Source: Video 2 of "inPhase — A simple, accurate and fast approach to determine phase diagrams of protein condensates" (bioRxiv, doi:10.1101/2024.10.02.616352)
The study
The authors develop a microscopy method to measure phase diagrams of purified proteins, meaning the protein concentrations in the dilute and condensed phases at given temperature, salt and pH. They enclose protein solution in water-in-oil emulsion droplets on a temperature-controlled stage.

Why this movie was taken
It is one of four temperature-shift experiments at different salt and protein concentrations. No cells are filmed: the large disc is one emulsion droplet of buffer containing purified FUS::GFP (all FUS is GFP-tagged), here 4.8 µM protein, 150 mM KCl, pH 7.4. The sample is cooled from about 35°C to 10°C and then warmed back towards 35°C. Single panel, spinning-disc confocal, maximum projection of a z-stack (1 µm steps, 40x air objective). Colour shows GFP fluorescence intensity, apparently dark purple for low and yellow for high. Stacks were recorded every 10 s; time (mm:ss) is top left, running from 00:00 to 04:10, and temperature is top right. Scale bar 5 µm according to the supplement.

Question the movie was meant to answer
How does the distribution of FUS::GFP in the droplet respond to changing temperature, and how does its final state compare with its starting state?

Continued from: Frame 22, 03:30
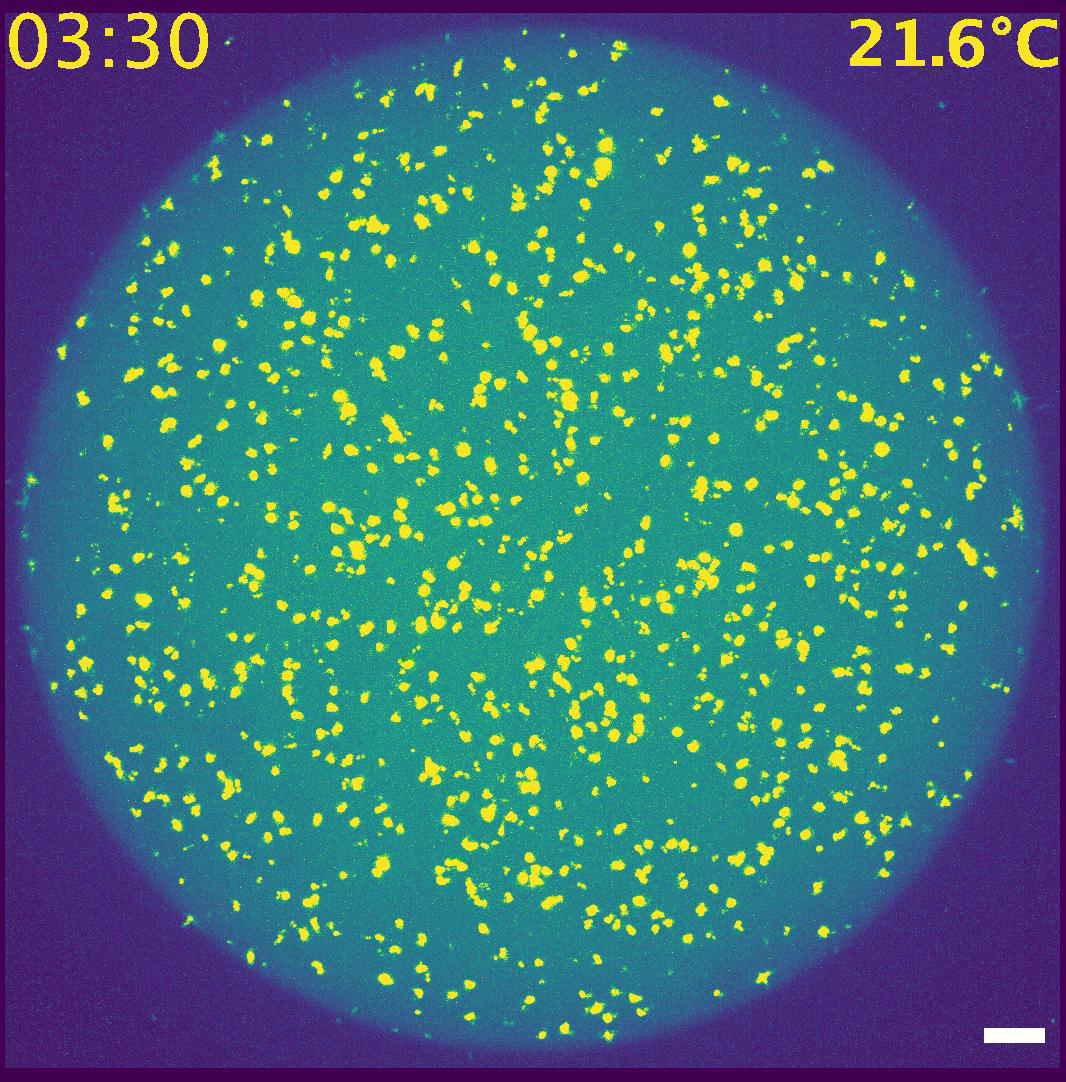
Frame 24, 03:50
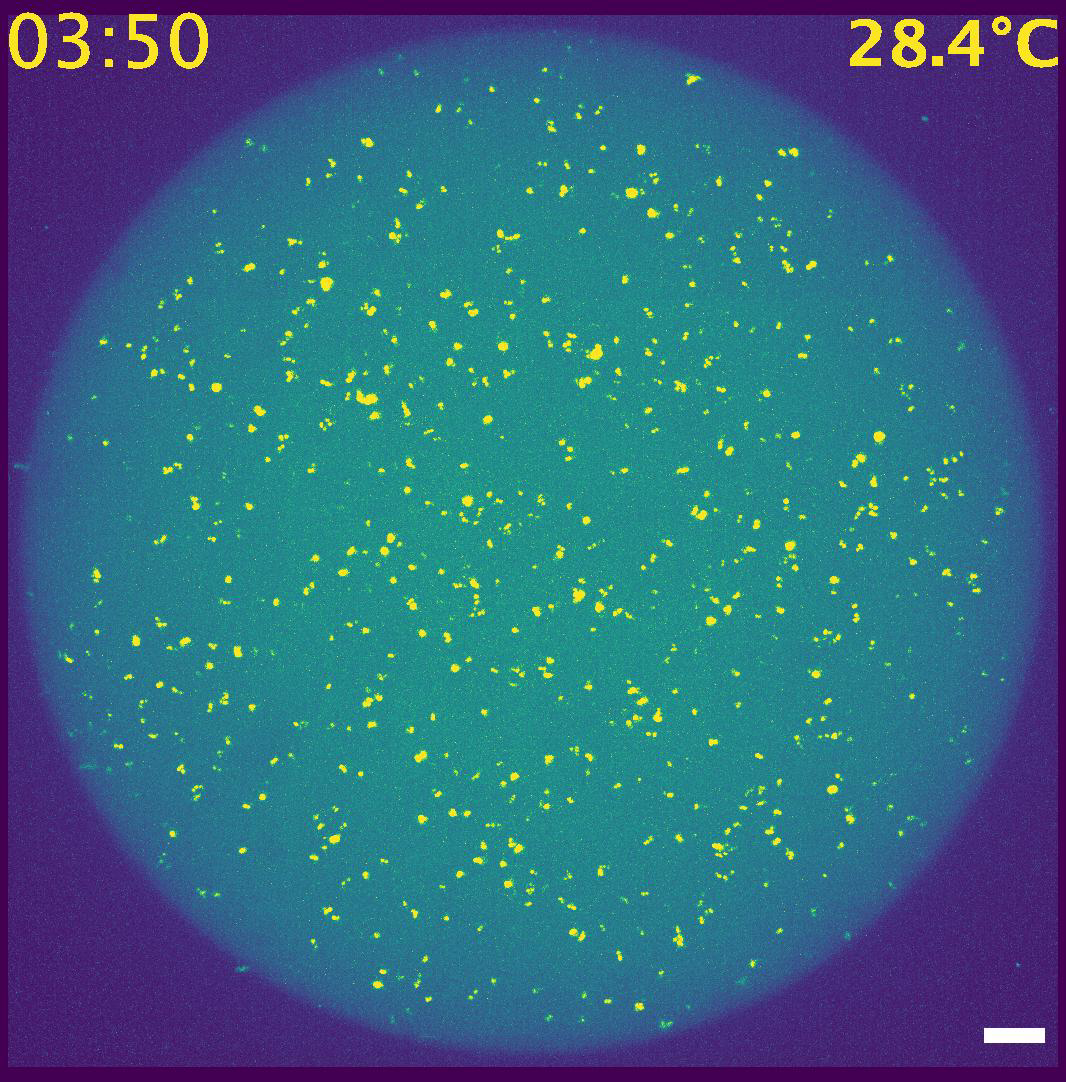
The FUS::GFP system is losing most of its remaining dense phase as it warms by 6.8°C to 28.4°C. FUS contacts no longer hold protein in the drops as fast as it escapes. The drops shrink and thin out steadily through 25.2°C: most are now about 0.5–0.8 µm across, with a few survivors near 1 µm. Many faint specks are probably drops about to vanish, or moving during the stack; at this size, blur and display saturation make widths approximate.

The dilute phase looks slightly dimmer, although dissolution must return protein to it. Warmer GFP fluoresces less, which probably outweighs the small remaining release.

Hundreds of drops still persist, whereas cooling produced only dozens by 24.6°C. Either the boundary lies close to or above this temperature, or dissolution and sample heating lag this rapid ramp; heat-resistant cores are also possible. The last few degrees should separate delay from irreversible assembly. Large clusters are almost gone, arguing further against a permanent network.

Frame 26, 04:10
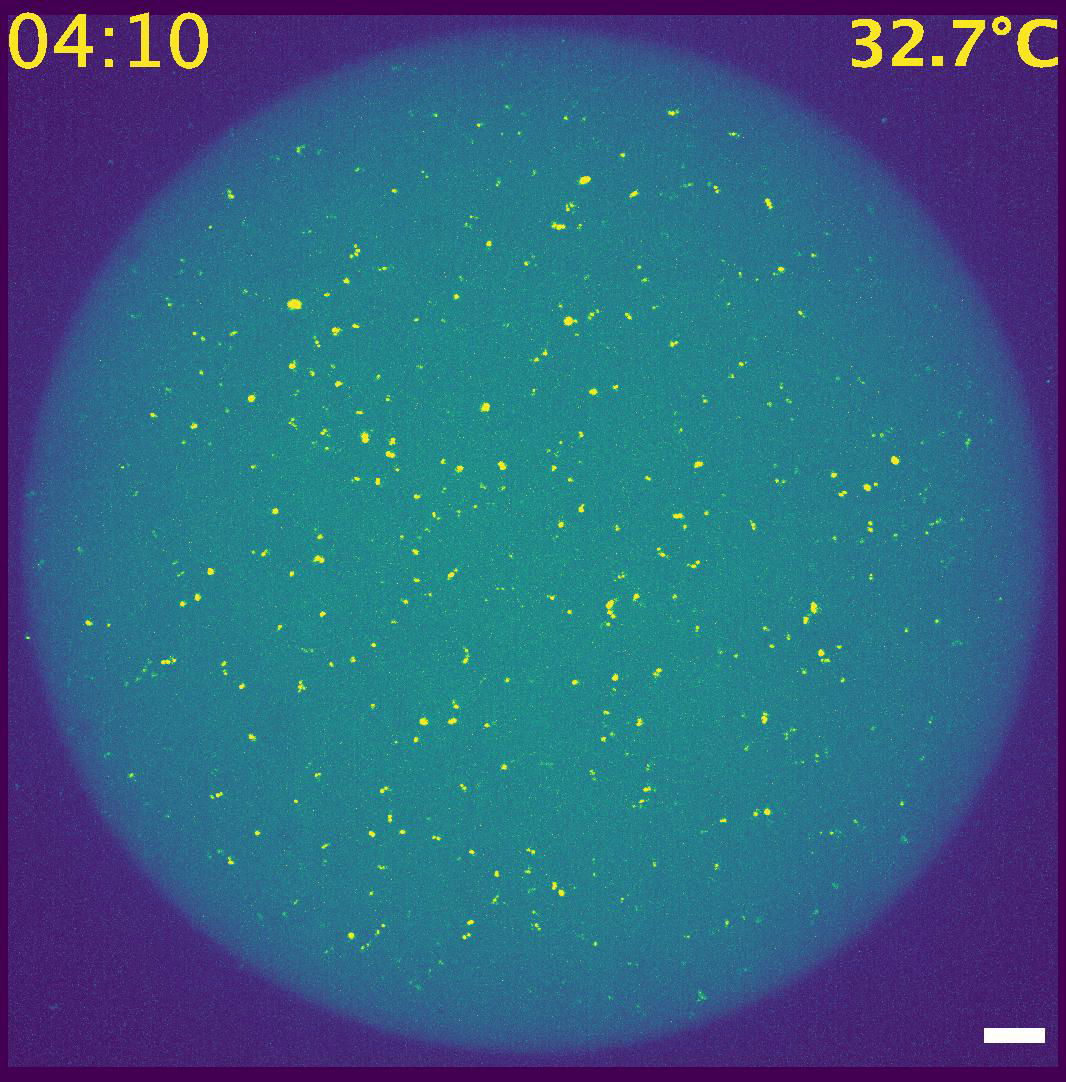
The FUS::GFP system has returned most of its condensed protein to the mixed phase by 32.7°C, but has not fully regained its starting state. The survivors shrink and thin out through 30.8°C, leaving a few hundred specks, mostly about 0.5 µm or less and a few near 1 µm. A drop narrowing from 1.75 to 0.5 µm loses roughly 98% of its volume, so little FUS remains condensed. The diffuse signal is again nearly even, within about 3% of its level at this temperature on the way down, and no network remains, so most contacts formed in the cold were reversible.

At 30.4°C during cooling there were only about a dozen specks. The excess could be drops still dissolving, since their decline continues and the temperature is still about 2°C short of its start, or small heat-resistant assemblies formed during the cycle. Such survivors also weaken my earlier use of drop survival to place the boundary above 21°C, because persistence may reflect lag or hardened cores.

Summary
FUS::GFP is held together in condensates by weak, reversible contacts. As temperature falls, mixing entropy no longer outweighs these contacts, so a fixed pool of protein divides into dense drops and a dilute phase. At 34.9°C (00:00) almost all FUS was mixed, apart from about ten specks. Sparse assemblies multiplied below 30°C, to about 90 by 21.1°C. Bulk nucleation followed between 17.6 and 15.0°C (01:30–01:40), and the dilute phase began to dim as drops grew to about 1.5–2 µm by 02:00. Near 10°C (02:20–02:40) net exchange had almost stopped. Allowing for GFP brightening in the cold, the dilute phase had lost roughly 40% of its signal, probably an underestimate because glow from the drops adds to it. Single drops kept moving, while groups and gaps changed over tens of seconds. Warming reversed the net flow: the dilute phase brightened from 02:50, and by 03:10 the drops were clearly shrinking together, each presumably losing FUS from its surface. By 32.7°C (04:10) the diffuse signal was nearly even again, with a few hundred small specks. Held at 35°C from 04:30 to 06:00, these fell from about 210 to about 140, their decline slowing almost to a stop.

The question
Cooling drives FUS::GFP from one mixed phase into hundreds of dense drops within a dilute phase, and warming dissolves almost all of the condensed protein. The frames at 00:00, 02:40, 03:10, 04:10 and 06:00 show this clearly. At the same temperature, the final diffuse signal is within about 3% of the start, a small deficit that also occurs in companion droplets with almost no specks, so bleaching is a likely cause. The reversal is not complete: more than ten times as many specks remain after about 90 seconds back at 35°C. The movie does not show whether they would eventually dissolve. It also does not fix the phase boundary, because assembly and dissolution followed different paths, and display saturation prevents comparison of dense-phase concentrations.

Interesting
1. State depends on thermal history: about 90 assemblies at 21.1°C during cooling, but over 900 drops at 21.6°C during warming. Near 18°C, the dilute signal suggests that about 99% of FUS was dissolved on cooling, but only about 90% on warming. Supersaturation before bulk nucleation fits this, but slow dissolution or thermometer lag could add to it. Slower ramps, holds at fixed temperatures and an in-droplet temperature probe would separate these.

2. Specks survive at 35°C. In the companion droplets they were also abundant at 100 mM KCl, where their number stayed level, but nearly absent at 200 mM and absent at 300 mM, so low salt may favour them; protein concentration also differed between droplets. They may be heat-resistant FUS cores or very slowly dissolving drops. In other work FUS drops matured over days to months (PMC11288893), so hardening within minutes would be fast, and pre-existing clusters that gathered more protein are an alternative. Longer holds, repeated cycles, varied time in the cold and photobleaching recovery of single survivors would test this.

3. Drops move yet coarsen little. Resolved bodies fell from about 1,040 at 02:00 to 870 at 02:40, but about 1,090 could be counted at 03:20 as shrinkage reduced overlap, so few were probably lost to fusion, although motion during the stack can split drops and inflate the count. By a rough estimate, if every collision fused, drop number might halve in about a minute, so limited time could explain this; a barrier to fusion or sticking is also possible. My confidence is low, because projection hides contacts. Longer cold holds with fast three-dimensional tracking, and varied salt, would show whether collisions end in fusion.

